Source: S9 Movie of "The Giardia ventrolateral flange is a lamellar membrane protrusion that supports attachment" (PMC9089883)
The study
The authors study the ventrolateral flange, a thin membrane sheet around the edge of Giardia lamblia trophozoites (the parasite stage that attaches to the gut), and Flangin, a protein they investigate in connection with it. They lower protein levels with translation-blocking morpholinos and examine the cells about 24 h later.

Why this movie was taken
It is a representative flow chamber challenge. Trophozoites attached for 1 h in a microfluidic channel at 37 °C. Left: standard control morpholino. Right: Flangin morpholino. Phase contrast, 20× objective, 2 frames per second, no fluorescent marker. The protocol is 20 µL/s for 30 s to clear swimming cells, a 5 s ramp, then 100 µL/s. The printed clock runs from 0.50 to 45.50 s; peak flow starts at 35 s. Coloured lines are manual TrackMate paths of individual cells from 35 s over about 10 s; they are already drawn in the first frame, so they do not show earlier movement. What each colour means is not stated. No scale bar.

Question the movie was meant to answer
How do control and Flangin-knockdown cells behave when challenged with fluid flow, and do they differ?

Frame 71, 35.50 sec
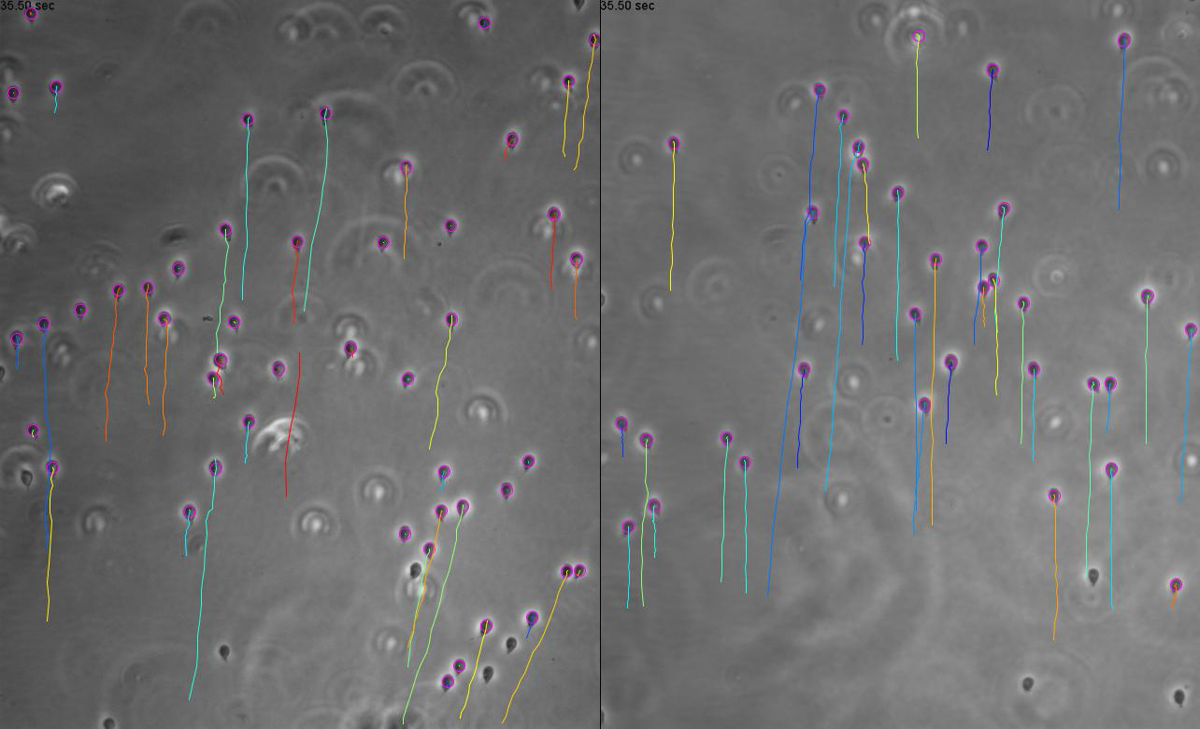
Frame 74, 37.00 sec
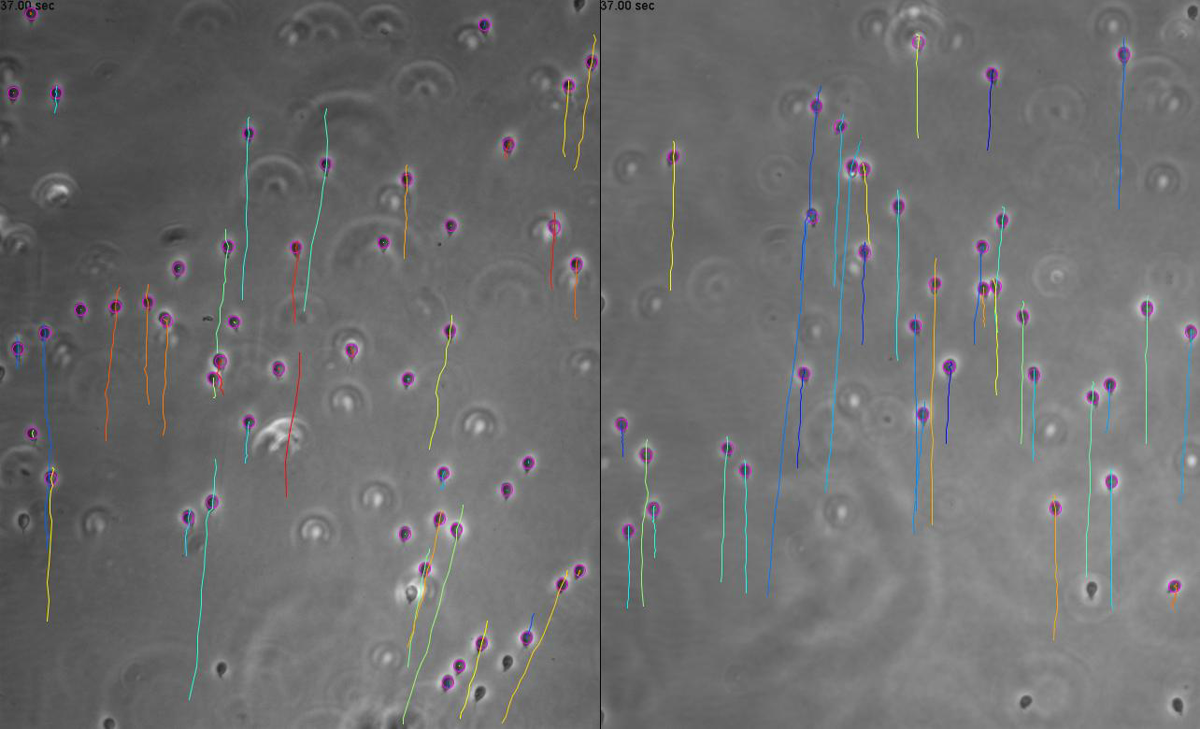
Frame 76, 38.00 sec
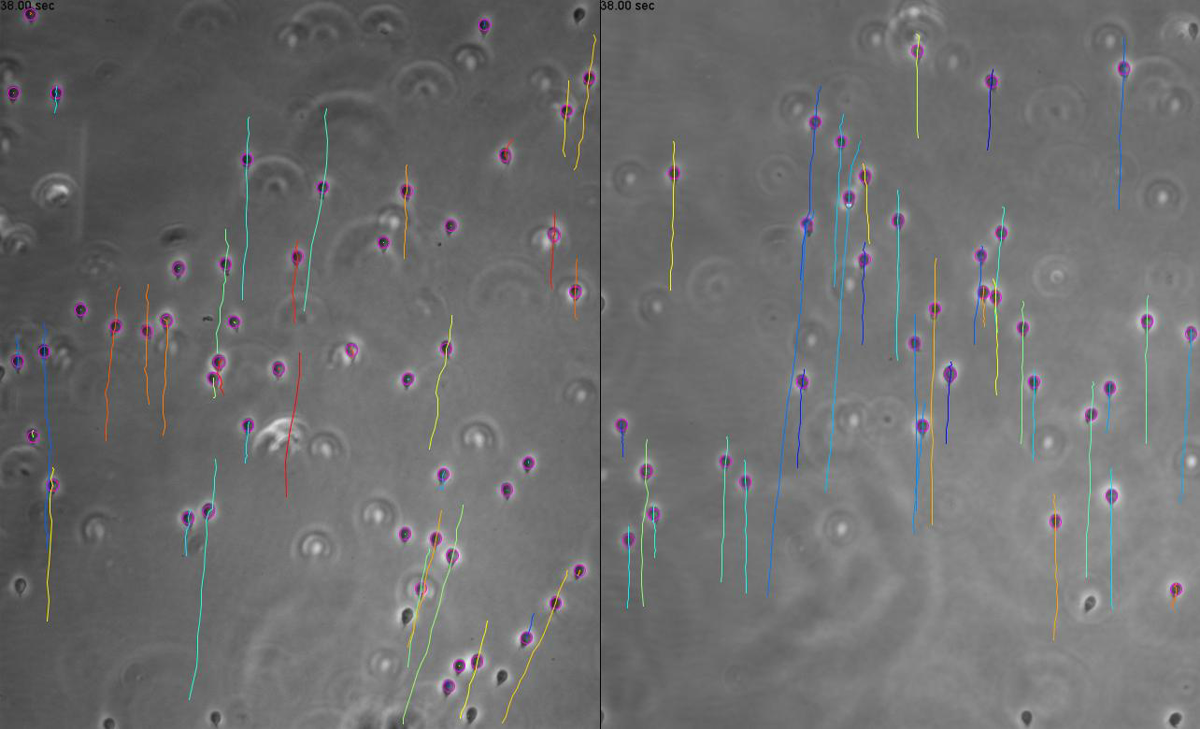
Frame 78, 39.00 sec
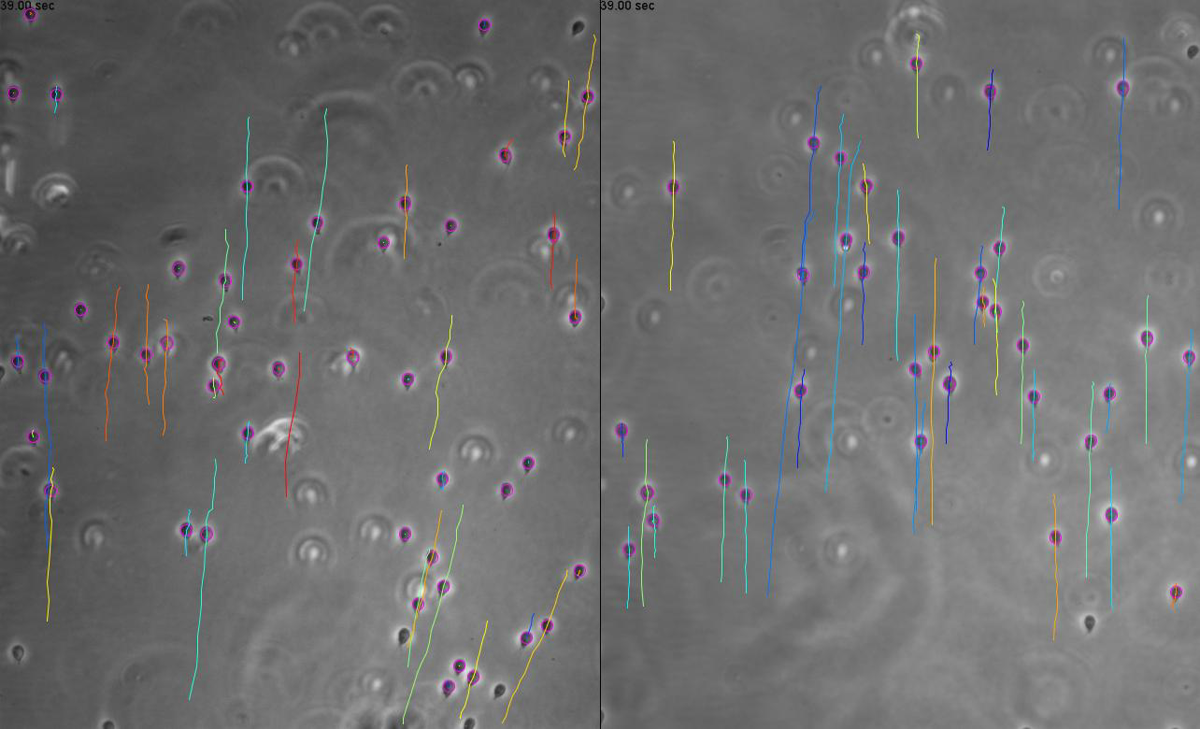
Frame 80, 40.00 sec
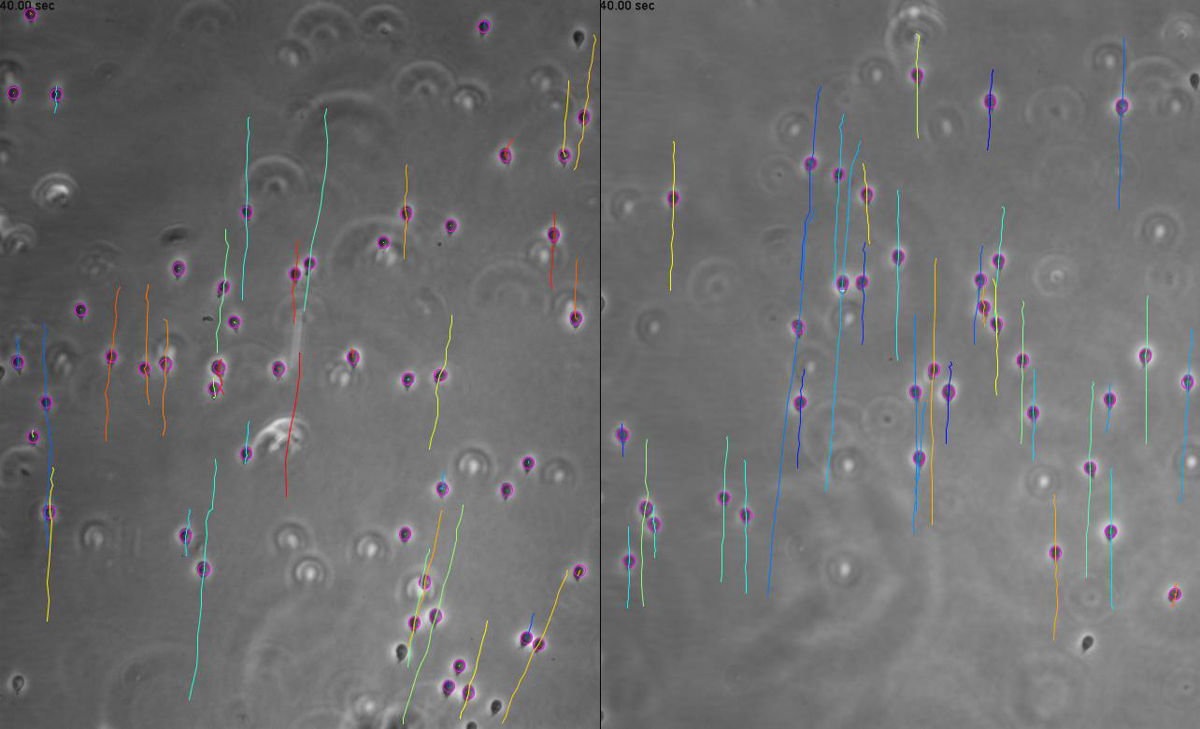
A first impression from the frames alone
Slipping controls often stop again under unchanged peak flow; knockdown cells almost never do. Seen: many controls slide up to a few body lengths and then stay fixed while neighbours keep sliding. By my count, 14 of 31 controls that slid stopped for at least 2 s; none of 35 knockdown cells did. Inference: Flangin or an intact flange may matter most for recovering grip after a slip, for example by letting a slipping disc reseal. That is a different role from setting the initial hold. Starting to slip and re-gripping could be scored as separate events. Sticky patches of glass or cell-to-cell variation could also cause arrests.

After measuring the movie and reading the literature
Only control parasites stop again under strong flow
In one pair of flow chambers, 15 of 31 normal Giardia cells that slipped under strong flow stopped again for at least two seconds, against none of 35 cells with reduced Flangin; a weaker overall grip could explain this, and a separate re-gripping mechanism is untested.

Do normal Giardia regain their grip after flow pushes them along the glass, while Flangin-depleted cells cannot? The tests that would settle why need other chambers, several flow rates and contact imaging, and cannot be run on this movie. The pattern itself is real here. From the authors' cell markers over ten seconds of nominal peak flow, 15 of 31 controls that slipped then stood still for at least two seconds; none of 35 knockdown cells did. Without two doubtful controls it is 13 of 29. Bodies stop while neighbours slide past. About nine stopped controls later moved on. Knockdown cells do pause briefly: 8 of 35 for one half-second step, 2 for two.

Sliding speeds are similar, about 7 pixels per half second. At the same speed, control stopping rates predict about 28 stops in the knockdown field; there are none. The difference in average velocity in this field therefore comes largely from cells that never slip or that stop.

A re-gripping role separate from initial hold is not established. Sixteen of 48 controls never slipped, against none of about 36 knockdown cells, so both abilities are lost together. At the gentler earlier flow, 19 of 19 knockdown cells that moved came to rest under strict tracing, although much of that motion was crawling. A lowered holding limit could explain this, and it fits the altered flange contacts with disc seals still forming, but the speed-matched deficit leaves a specific stopping defect open.

The main evidence against generality: one chamber per condition; knockdown cells already more mobile before the ramp (17 of 34 vs 4 of 47); and six pooled assays with many knockdown cells near zero velocity, whereas only 3 of 35 here average 5 um/s or less. Cells quiet beforehand still differ, 14 of 25 vs 0 of 17. Flow may have been rising until frames 76-78, but 11 control cells began to stop at frame 78 or later. Sticky patches are not excluded, since almost no cell crossed another's stopping spot.

The paper reports displacement and one velocity per cell; I found no scoring of stops. A sister study of DAAP1 gives mean speeds, and TIRF work describes reattachment during skimming. What is left as new is the stopping count. Scoring onset and arrest in all six assays at several flows would decide: a lowered limit predicts normal holding and stopping at lower shear; a re-grip defect predicts normal holding with poor stopping.

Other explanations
1. Chamber difference, with this knockdown field unusually weak (about 20%).
For: one chamber each. Knockdown cells were already more mobile before the ramp: 17 of 34 displaced >3 px over f40-69 vs 4 of 47 controls. Net speed at or below 5 um/s was 3 of 35 here vs roughly 46% in my reading of pooled Fig 7B, and Fig 7C shows many knockdown cells near zero (bin edges and scale approximate).
Against: among cells quiet before the ramp, 14 of 25 control sliders arrested vs 0 of 17 knockdown under strict tracing (14 of 26 from the looser trace). Similar sliding speeds argue against a gross flow mismatch but do not measure shear.

2. Flange-specific re-grip or resealing (about 18%).
For: speed-matched deficit.
Against: initial hold fails too, so the two roles are not separated; knockdown cells stop at low flow; pooled data contain near-stationary knockdown cells. Disc contact is not visible in phase contrast.

3. Sticky wall spots (about 5%).
Against: arrested sliders are not clustered (nearest-neighbour permutation p 0.92). For: the right edge has 5 of 7 arrested. Only one track crossed an arrest spot within 14 px, so the direct test has almost no power and this is not excluded.

4. Tracking or flow artefact (about 2%). Against: bodies confirm stops; neighbours keep sliding.

5. Collision: most arrests have the nearest tracked cell 20-85 px away; L42 and L46 have one at 17 px, so it could explain only a few. Untracked cells were not measured.

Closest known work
PMC9089883 (opened, source) is nearest: same cells; reports displacement and one velocity per cell. Left as new: who stops again after slipping, and that speed while moving is alike in this field.
PMC8986099 (opened): DAAP1 depletion, nearly the same assay; depleted cells slide faster and leave the field sooner, with poorer disc seals by TIRF. Same kind of deficit; the passages read give mean speed and loss from view, no arrests.
PMC3150270 (opened): stepwise attachment by TIRF; in skimming the bare area "reappears when the cell pauses or reattaches". Precedent for reversible grip, without flow-induced slip or Flangin.
PMC2238710 (opened): at high flow cells turn upstream, then detach (data not shown). Passages read do not score stopping.
Seven searches found no paper scoring arrest after flow-induced slip in Giardia; the search covers titles and abstracts of open papers only.

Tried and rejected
Two first marker detectors gave side-lobe false tracks and were discarded; the ring-coverage detector replaced them. One body-tracking run returned nothing and was redone. L42/L50 were merged and spurious fragments dropped. The looser low-flow trace can jump between cells (R26, R12), so a strict trace was run. Rejected: markers frozen over moving cells, faster sliding alone explaining the missing arrests, whole-field flow drop. Too weak to use: low-flow slip-then-stop (3 of 6 vs 3 of 4) and the wall-spot crossing test (one crossing).

